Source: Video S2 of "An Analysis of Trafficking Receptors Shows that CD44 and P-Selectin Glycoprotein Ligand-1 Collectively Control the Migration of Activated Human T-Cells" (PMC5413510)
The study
The authors examine which glycoproteins on activated human T-cells act as ligands for E-selectin, an adhesion molecule of inflamed endothelium, comparing CD44, PSGL-1 and CD43.

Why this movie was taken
It is one of a pair of blot rolling assays (Video S1 is CD44). PSGL-1, the reference protein, was immuno-purified from activated human T-cells, run on a gel, blotted, stained with HECA-452 and the membrane made transparent. CHO cells expressing E-selectin (CHO-E) were perfused over it in a parallel plate flow chamber at 0.5 dyn/cm², with 2 mM calcium. The moving cells are CHO-E, not T-cells. Imaris software was used for tracking; the red balls appear to be its markers for tracked cells and the lines their paths, coloured by time (blue early, red late). Single panel; recorded at 1 frame per second; clock 0 to 1 min; scale bar 100 µm.

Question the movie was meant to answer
How do E-selectin-expressing cells behave on blotted PSGL-1 under flow, and, if they move along it, how fast?

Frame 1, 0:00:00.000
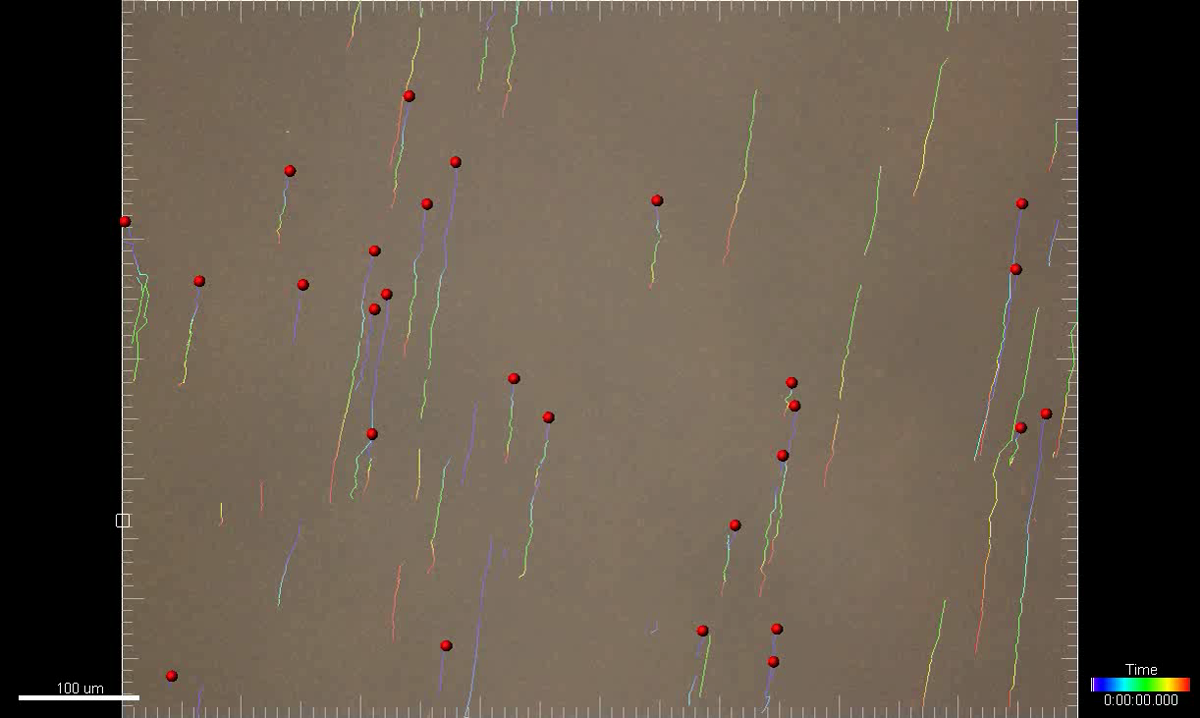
The system is a selectin adhesion assay with the usual geometry reversed: CHO cells carry E-selectin, and the PSGL-1 from activated T-cells is fixed on the membrane beneath them. In vessels, E-selectin on inflamed endothelium binds sialylated, fucosylated glycans (sLeX-type, recognised by HECA-452) on passing leukocytes. This calcium-dependent binding forms and breaks quickly, so a cell pushed by flow rolls, with new bonds at its front replacing those that fail at its rear. The assay asks whether PSGL-1's glycans alone, without a living T-cell, can support this at 0.5 dyn/cm².

At time zero, over two dozen tracked CHO-E cells are already at the surface; the markers stand in for cell bodies too faint to make out. The paths cover the whole minute, so they preview movement that has not yet happened. Most run nearly parallel, as expected if flow drives the cells rather than crawling. One cell's path spans the full time scale but only about 60 µm, roughly 1 µm/s; another covers about 210 µm, near 3.5 µm/s. Unattached cells near the wall would probably travel at hundreds of µm/s, so these speeds suggest bond-braked rolling, with cell-to-cell variation. Without a ligand-free lane or calcium removal, the frame alone cannot prove specificity.

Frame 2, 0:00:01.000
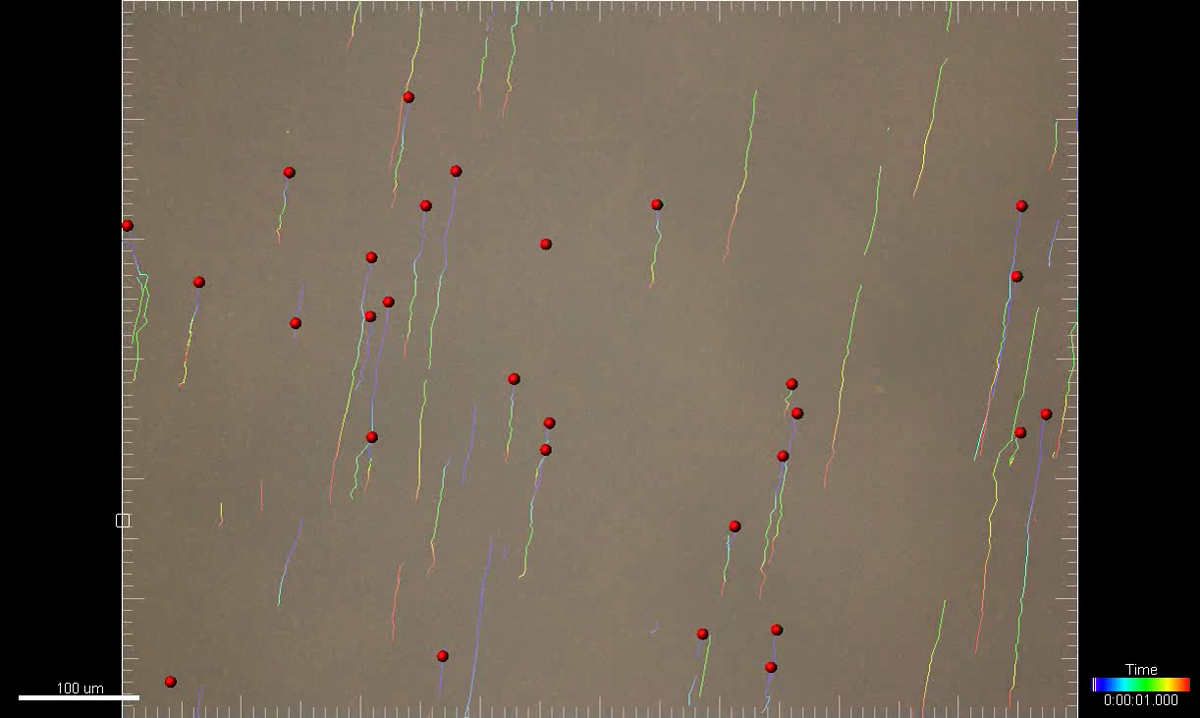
The CHO-E cells move downstream at very different speeds, as expected if each is held by only a few E-selectin–PSGL-1 bonds that break and re-form by chance. In this one second most cells advance about 1–9 µm. Several shift by no more than about 1 µm, too little to tell apart from tracking error, so they are nearly arrested for now. One cell slides about 32 µm, several times farther than its neighbours under the same flow. It is probably between firm bonds or crossing a ligand-poor patch, though tracking error could contribute. Its path ends only about 15–20 µm farther on, so it may soon detach or be lost by the tracker.

Two further cells gain markers. They may be newly tethered or newly detected. One has no drawn path, so how long it stays bound cannot be read from the paths. One second cannot separate lasting differences between cells, such as E-selectin level, from momentary bond fluctuations.

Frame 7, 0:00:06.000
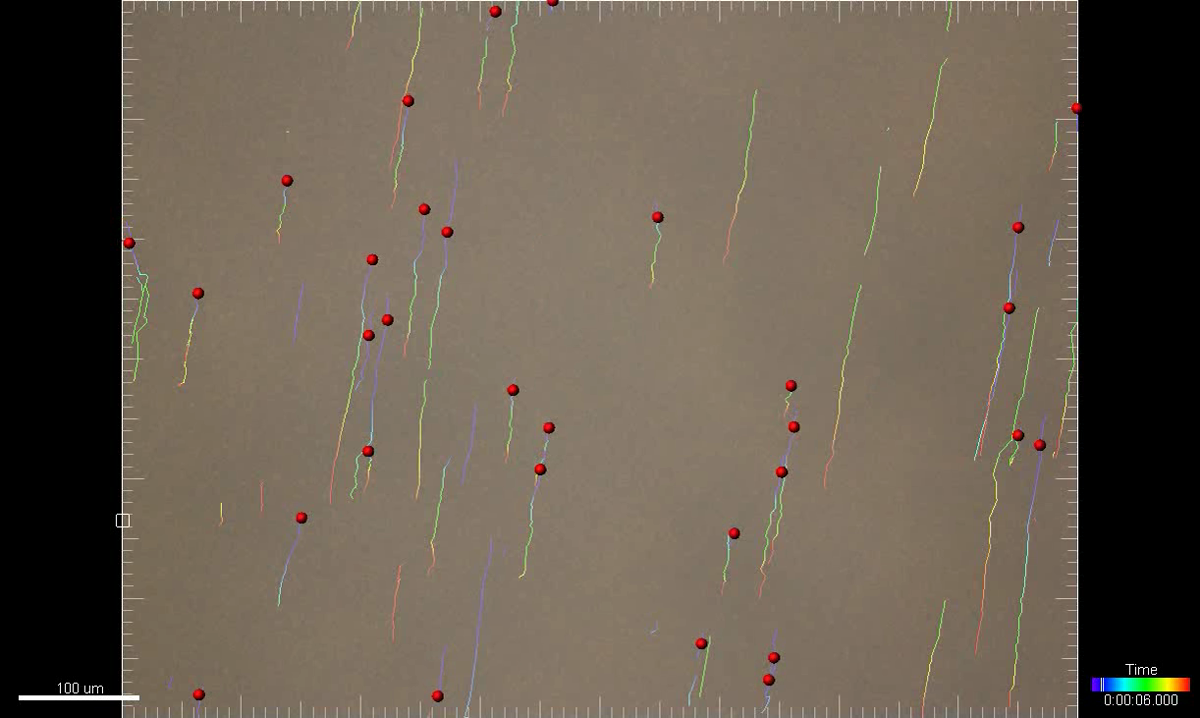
The CHO-E cells roll in a stop-and-go fashion, as expected when each is held by a small, fluctuating number of E-selectin–PSGL-1 bonds. One cell advances about 3 µm, slips roughly 38 µm in the next second, then slows to about 2–6 µm/s; it probably lost most of its bonds and was caught by fresh PSGL-1 before escaping. Another barely moves for two seconds, then covers about 25 µm in three. Such switching within single cells shows that momentary bond changes add to any lasting differences between cells. Most others advance about 2–33 µm over the five seconds.

The fast slider from the first second is gone by 3 s, having detached or been lost by the tracker. The cell without a drawn path does the opposite: it shifts only about 2 µm through 5 s before its marker vanishes, so a missing path does not mean a fleeting contact. A new cell appears away from the edges at 5 s, probably captured from flow, and is almost stationary a second later.

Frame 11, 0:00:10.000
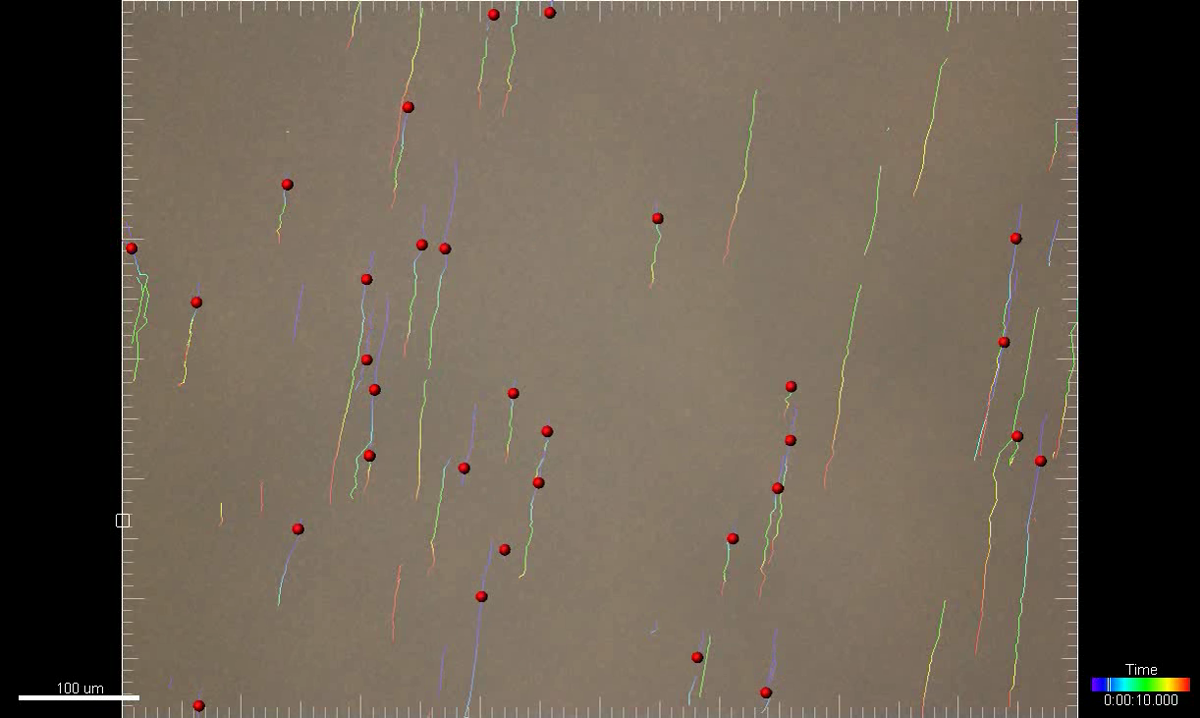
The CHO-E population now shows three adhesion states under the same flow. At least six cells creep no more than about 3 µm in four seconds, probably held by several E-selectin–PSGL-1 bonds at once. Most others roll at roughly 1–7 µm/s. Two cells first marked mid-field at 7 s keep moving at a fairly even 13–19 µm/s, as if newly caught from the stream and still supported by few, short-lived bonds, although late detection could also explain their appearance. A third, first marked at 8 s just beside one of these, stays almost still, so local capture does not fix how firmly a cell holds.

Another cell slips about 40 µm in one second, then slows to 3–8 µm/s, the second clear slip-and-recapture. Its braking again suggests that PSGL-1 farther along the membrane can re-engage it.

A neighbour loses its marker at 8 s but regains it at 9 s, so a brief marker loss need not mean detachment.

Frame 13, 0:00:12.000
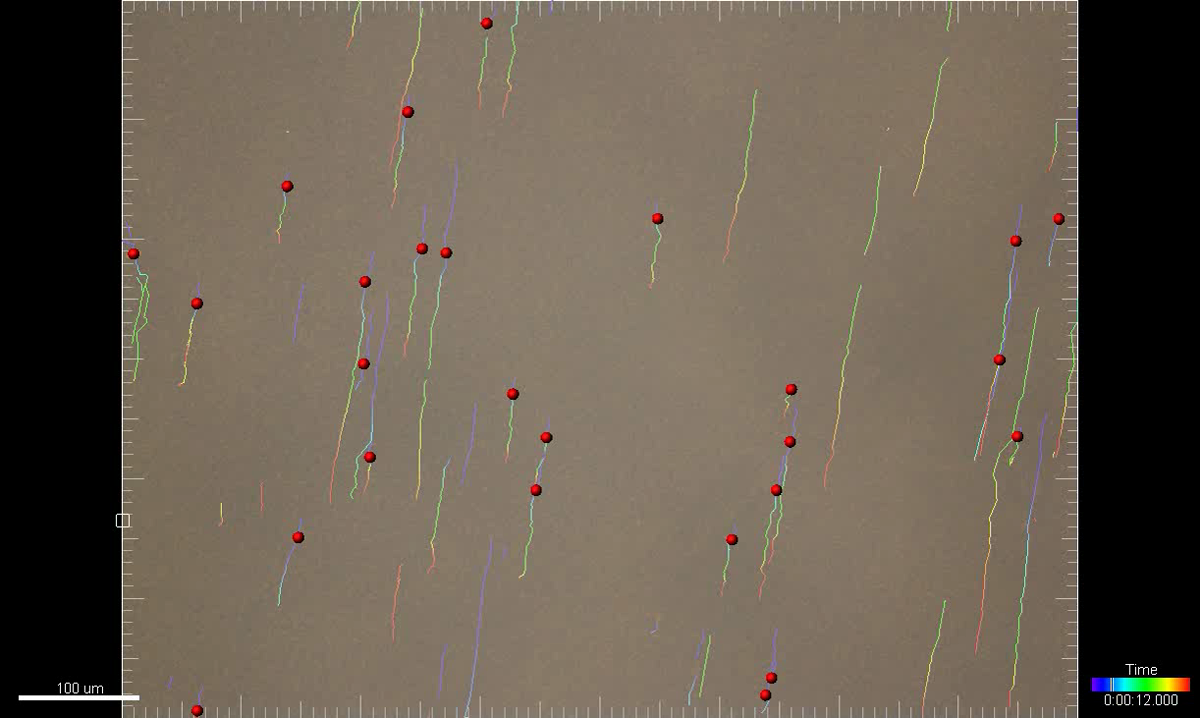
Rolling on PSGL-1 remains a balance between firm holding and loss of grip: most CHO-E cells advance only about 0–9 µm in two seconds, and several stay almost still, presumably because enough bonds persist to resist the drag. One of the two fast mid-field cells brakes abruptly, from roughly 13 µm/s to about 1 µm in a second, so a poorly held cell can still gain grip, probably by forming fresh bonds. The other covers a further 14 µm, then disappears where its path ends. Its nearly still neighbour shifts about 7 µm and also loses its marker, which may be a detachment or a tracking gap. At the opposite side, another cell goes from about 2 to 12 µm in successive seconds.

Seven markers vanish, but four lie on paths that continue downstream, including the braked cell's, so these are probably tracking gaps. At most three could be detachments. Two cells gain markers, one just upstream of a slow roller.

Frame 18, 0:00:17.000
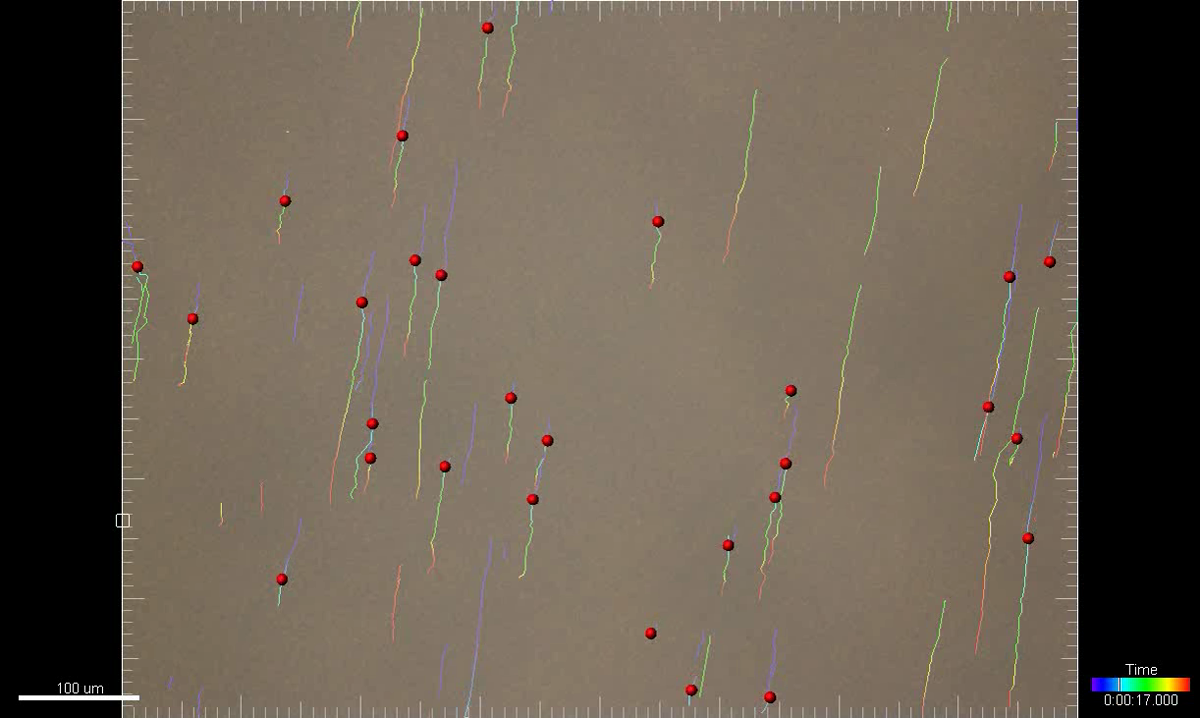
Attached CHO-E cells still alternate between holding and slipping under the same drag, as expected if the number of load-bearing E-selectin–PSGL-1 bonds varies moment to moment. One fast roller near the field's edge advances about 3 µm, slips about 29 µm in the next second, then brakes to roughly 1–4 µm/s, which fits bond loss followed by re-engagement farther downstream. Its neighbour moves in uneven steps of about 0–16 µm/s.

Firm holding also lasts: at least seven cells move no more than about 4 µm in five seconds. One is almost fixed while a cell about 40 µm downstream rolls some 18 µm, so bond number, E-selectin level or local PSGL-1 density probably differs between cells.

Six markers appear at 13 s, mostly on paths begun earlier. One is the nearly still cell lost at 12 s, back for a second within about 5 µm of where it vanished, so that loss was probably a tracking gap. The cell that braked at 11 s is also marked again, about 35 µm farther on, so its hold did not last. One cell starts a path at 14 s and covers only about 8 µm in three seconds, probably a new capture. Another is lost at its path's end, a possible detachment.

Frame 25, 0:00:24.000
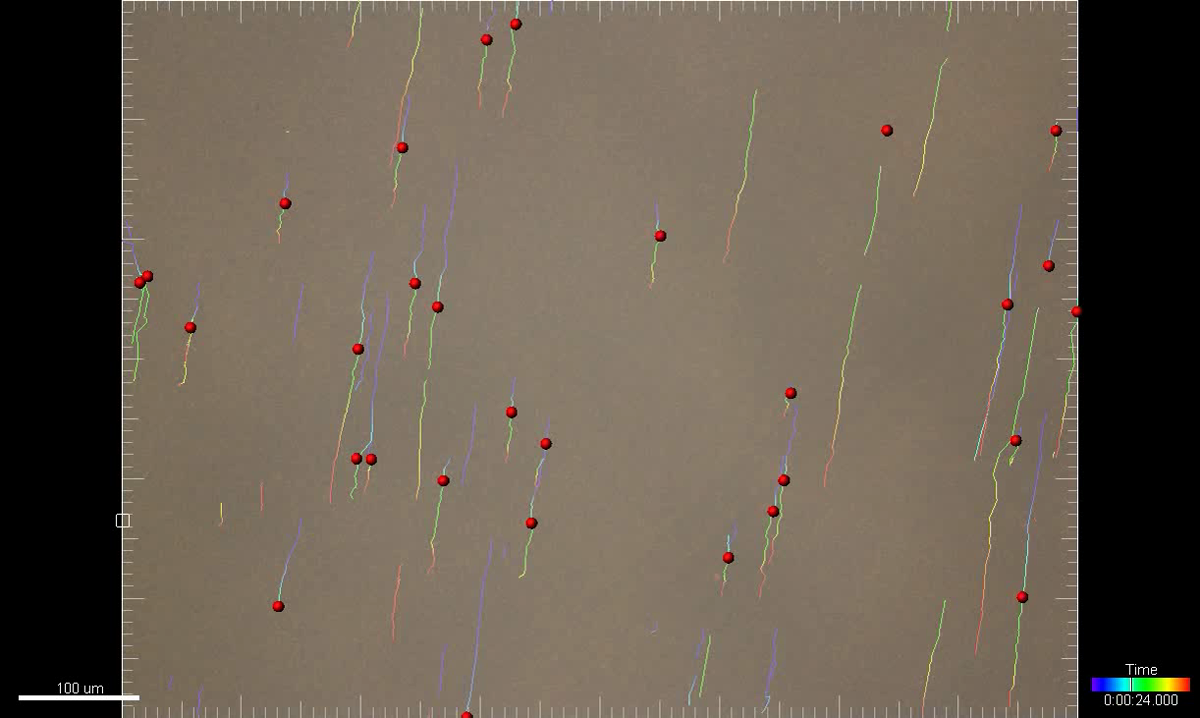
Grip on PSGL-1 is now mostly firm: the median CHO-E cell followed throughout advances about 12 µm in seven seconds, under 2 µm/s, and six move no more than about 3 µm. The long one-second slips seen earlier are absent here, perhaps partly because some poorly held cells have already left.

Two cells on the same side hold weakly in different ways. One is almost still until 19 s, then moves 9–14 µm in most seconds with a near halt between, and stays attached, as if it repeatedly loses and regains bonds. The other speeds up from about 7 to 14 µm/s without a pause and is lost at its path's end at 23 s, a probable detachment. Its steady acceleration suggests that its bonds failed progressively.

One roller catches up with a nearly fixed cell and ends beside it, displaced about 11 µm across the flow, probably deflected by contact as their bodies meet.

Four new markers and one regained one appear around 21–22 s, including one at the field's edge; some are probably new captures. Another roller leaves through the downstream edge, which is not detachment.

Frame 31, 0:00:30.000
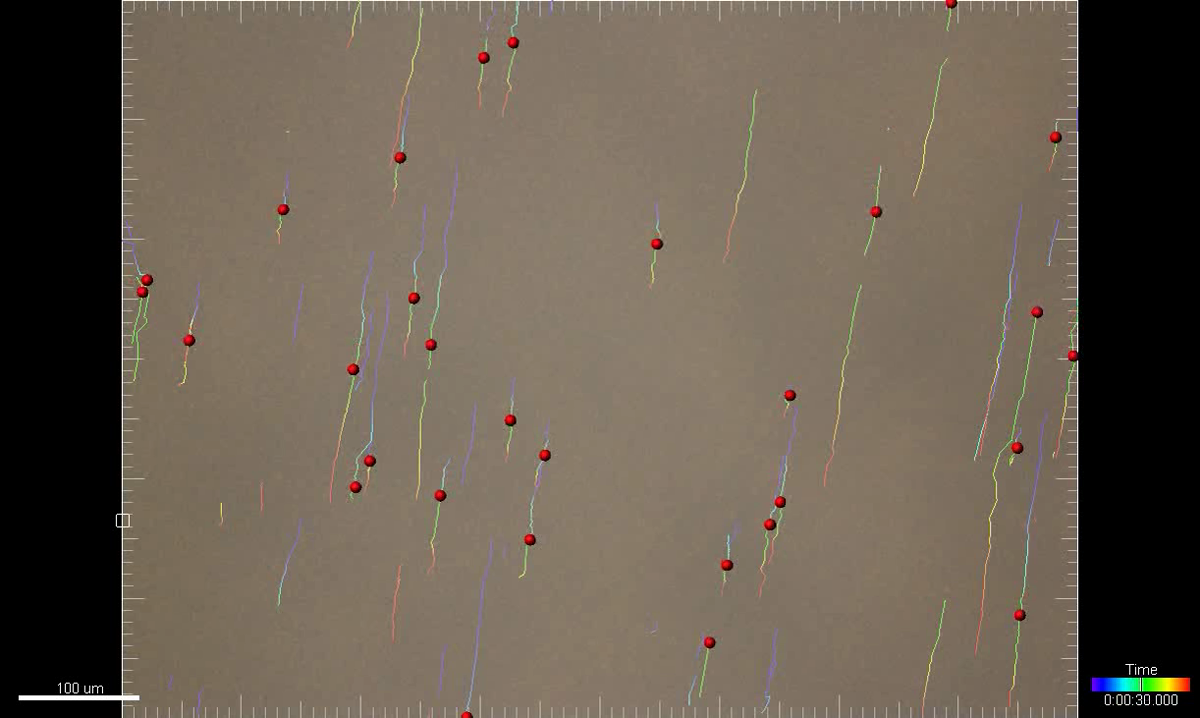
Grip on PSGL-1 is steady for most CHO-E cells: the typical cell advances about 11 µm in six seconds, still near 2 µm/s. Under constant drag, this suggests that bond formation and rupture are roughly balanced.

Two cells near the same side probably slip and re-grip. One marker vanishes as another appears about 36 µm downstream a second later, then creeps only a few µm in five seconds. The second apparently jumps about 30 µm, holds at 2–7 µm/s, then slips about 20 µm. Neither jump lies on a continuous path, so a separate detachment and capture remain possible; equally, some detachments counted earlier may have been slips.

The touching pair separates: one cell rolls 24 µm while the other moves about 1 µm, so contact did not lock them together. A probable new capture settles near 2 µm/s, another cell enters from upstream, and one is lost at its path's end.

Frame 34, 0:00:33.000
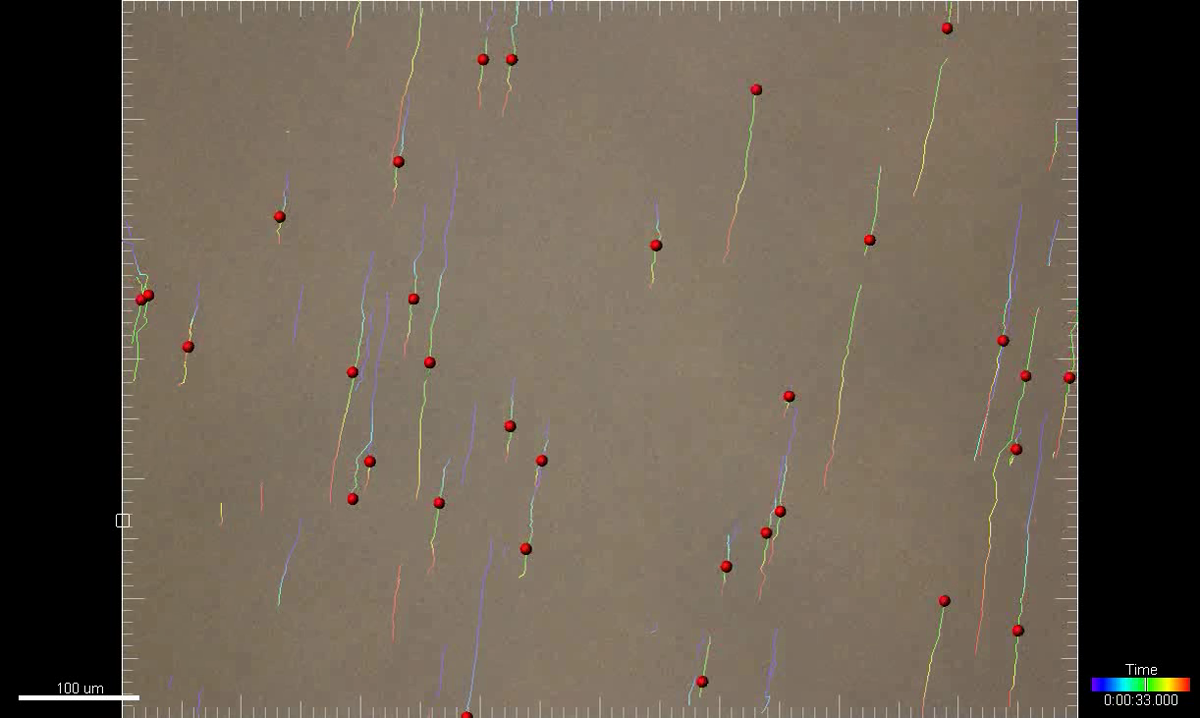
The CHO-E cells still both hold and slip, and one shows how fully grip can fail and return. It stays almost still for a second, travels about 50 µm in the next, the longest slip so far, then creeps only about 2 µm. Unlike the jumps between 24 and 30 s, this one lies on a continuous path, which supports loss of most or all bonds followed by fresh E-selectin–PSGL-1 bonding downstream. One-second sampling cannot show whether the cell briefly floated free.

Another cell holds for two seconds, then advances about 11 µm, whereas a third rolls at a fairly even 5–9 µm/s. At least eight move no more than about 2 µm, so the same drag is being resisted very unequally.

Two cells appear mid-field at the start of new paths, probably captured from flow; the earlier one stays still for its first second, so firm holding can follow capture quickly. Two lost markers lie on continuing paths or return, suggesting tracking gaps.

